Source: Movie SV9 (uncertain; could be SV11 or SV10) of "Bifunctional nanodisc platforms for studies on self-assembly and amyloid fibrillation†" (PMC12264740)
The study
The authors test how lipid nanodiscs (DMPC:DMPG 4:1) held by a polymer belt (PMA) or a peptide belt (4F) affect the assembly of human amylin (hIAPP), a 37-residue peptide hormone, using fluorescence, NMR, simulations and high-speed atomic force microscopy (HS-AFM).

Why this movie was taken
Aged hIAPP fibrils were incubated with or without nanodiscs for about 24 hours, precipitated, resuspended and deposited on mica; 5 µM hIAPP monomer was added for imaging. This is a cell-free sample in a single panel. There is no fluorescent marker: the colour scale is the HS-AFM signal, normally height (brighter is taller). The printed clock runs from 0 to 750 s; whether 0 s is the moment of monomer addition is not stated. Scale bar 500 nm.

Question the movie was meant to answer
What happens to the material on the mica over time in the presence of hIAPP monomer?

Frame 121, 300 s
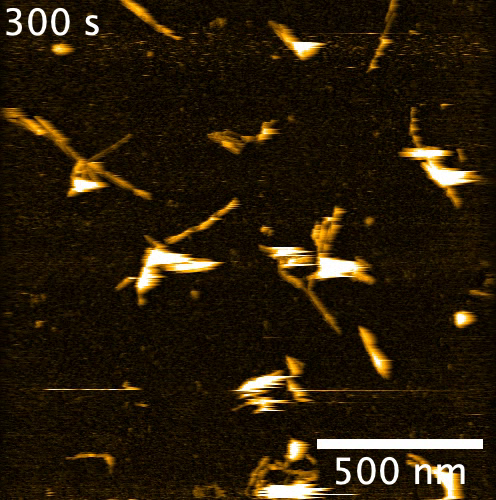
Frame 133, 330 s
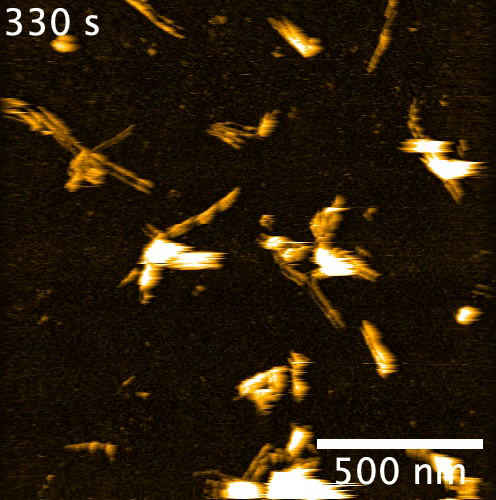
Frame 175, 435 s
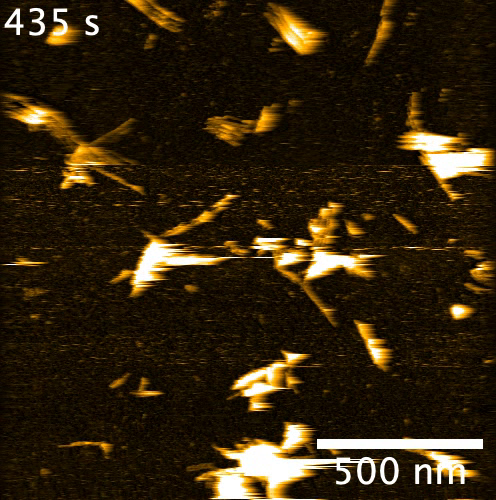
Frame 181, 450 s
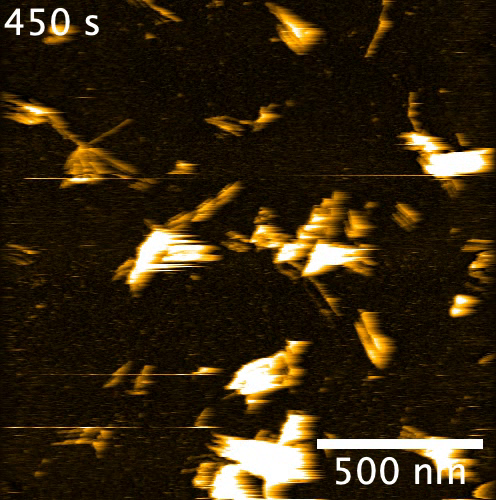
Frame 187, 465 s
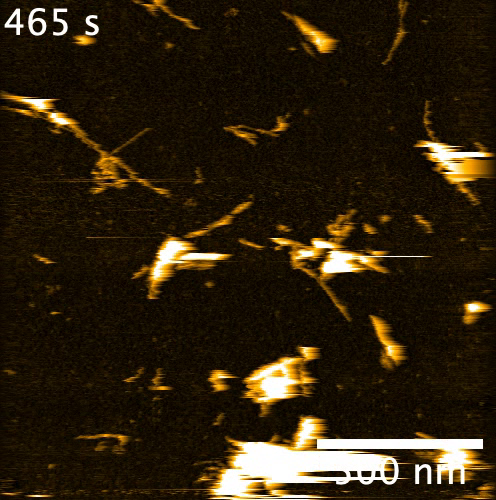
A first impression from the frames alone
Height gain stops abruptly at the junction: the loop and core become tall while the connected thin fibril stays low. Seen: at 0 s the loop, the core and the thin fibril are all resolved as connected strands, and the loop and thin fibril are low. From about 300 s the core becomes tall, and by 645–705 s the loop is a tall ring that still follows its original outline. The thin fibril leaving the same junction stays low, narrow and constant in length to 750 s. Notes 4, 17 and 19 describe the core gain and the static tip separately, but not that the boundary falls within one connected network or that the ring keeps its earlier path. Established: fibril sides can catalyse secondary nucleation, and fibril polymorphs differ in surface activity. Inference: material may add along particular strand types or at crossings, rather than landing at random. Neighbouring low strands limit tip broadening as a full explanation, but fragments trapped by a rougher cluster would look similar.

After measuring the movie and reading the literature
Clump thickens; its attached thin fibril does not
In one amylin fibril clump filmed for about 12 minutes with added amylin, the clump and part of its loop became taller while one thin fibril joined to it kept its height and length, and the dividing line fell where the strand was already lower at the start.

Human amylin seeds on mica were imaged with fresh monomer added. The first reader saw a branched clump and its loop grow tall while a thin fibril joined to them did not.

What cannot be tested comes first: there are no raw heights, no monomer-free run, and the five other movies I could open did not include a known seeded-fibril movie. The cause therefore stays open, and the count is one junction.

The contrast itself is real. After aligning the 51 scans, the thin fibril stays within 25% of its early signal in 48 of 49 usable scans, while the upper arm of the loop exceeds 1.5 times its early value in 7 of 7 late scans. The tip of the thin fibril does not move. An unchanged strand in the same images excludes a change of colour scale; the ring's dark hole in the sharpest scans and its position away from the smear argue against a tip ghost.

Three corrections follow. The core was near saturation at 0 s, so only its spread is measurable. The boundary is not at the junction: the last 25-35 nm of the loop's own arm stays low too (0 of 7 late scans above 1.5 times), although its last values are slightly raised. And a height step was there from the first two minutes.

That step suggests a strand-type rule, but other strands speak against it as a general one. A thick rod on the left cluster stayed flat; the fan above the core, equally bright at the start, saturated. The loop's right stub began low and gained. Far from tall material nothing gains much, whatever its starting height. One isolated rod became tall within a single scan, which looks like capture or piling-up rather than smooth growth. Capture and side or defect nucleation both fit, and close to tall objects tip widening adds to the gain.

The movie's identity was also wrong. Figs 2h and S4 show this field as the PMA-nanodisc sample, so it is SV11, not the nanodisc-free control. The authors report elongation; I found no height analysis of these fibrils and no mention of this junction.

Side growth and branching are already filmed for huntingtin, imaged for Abeta42, and rare nucleation defects are proposed. What is left is one new example of patchy amyloid growth, not a new mechanism.

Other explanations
1. Strand-type (polymorph) specific side nucleation, the first reader's idea, 15%. For: the boundary coincides with an initial height step. Against: the left thick rod (364) stays flat while the fan (355) saturates; the low right stub gains; no dependence on starting height beyond ~120 nm. Polymorph untested.
2. Crossings or defects as nucleation sites, 20-25%. For: gain concentrates near clusters. Against: nearness equally favours trapping and tip widening; an isolated rod also became tall; the X crossing's arm and leg did not gain.
3. Landing or tip-induced piling of preformed fragments, ~45%. For: one-scan jumps and new pieces appearing elsewhere. Against: core footprint rises over many scans.
4. Tip or scan artefact as the whole cause, ~10%. For: smearing to the right, thin-fibril profile width swinging 4-13 px, unreliable values within 10-20 px of tall objects (may explain the right stub), hole partly filled in several late scans. Against: sharp scans at 645-675 s keep the ring with the thin fibril at its early width, and the ring lies on the side away from the smear.
5. Change of display scale, <3%: thin fibril constant.
Rivals 1 and 2 together make up the ~40% for nucleation.

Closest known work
Nearest, opened in passages: PMC12203585. HS-AFM of huntingtin exon 1 shows new fibrils nucleating on seed sides, branching and bundling, with stagnation phases. Same: bulk grows from fibril sides under HS-AFM. Differs: protein, and single branches are resolved there. What is left as new: only the example, a boundary between gaining and static parts within one connected hIAPP network, n = 1.
PMC10288637 (opened): Abeta42 aggregates grow along fibril sides; none on non-cognate fibrils. Differs: protein, dSTORM.
PMC12923811 (opened): secondary nucleation sites are rare defects, including branches and dislocations, extended by argument to IAPP. Predicts patchy growth; differs: mostly bulk kinetics.
PMC7352471 (opened): HS-AFM review, amylin fibril thickness 9-20 nm, pauses, structure-dependent Abeta growth. No such junction in the passages read.
PMC8873464 (opened): bulk hIAPP assembly dominated by secondary nucleation.
PMC9301912 (search opening only): IAPP secondary nucleation on membranes.

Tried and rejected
Global scale change: rejected, thin fibril flat in 48 of 49 scans. Double-tip ghost as origin of the ring: not supported in 4 of 5 scans checked. Initial height as the general rule: rank correlation 0.90 across 14 objects, but it compares early with late absolute height and is capped by saturation; it vanishes beyond ~120 nm, and strands of equal starting height diverge. First registration failed on a software argument; global phase correlation left residual drift, so I registered on the thin fibril. Scans at 495 and 705 s fitted poorly and are excluded in a check. The strands in a check were chosen by eye and locally re-aligned, so they illustrate and do not sample the field.

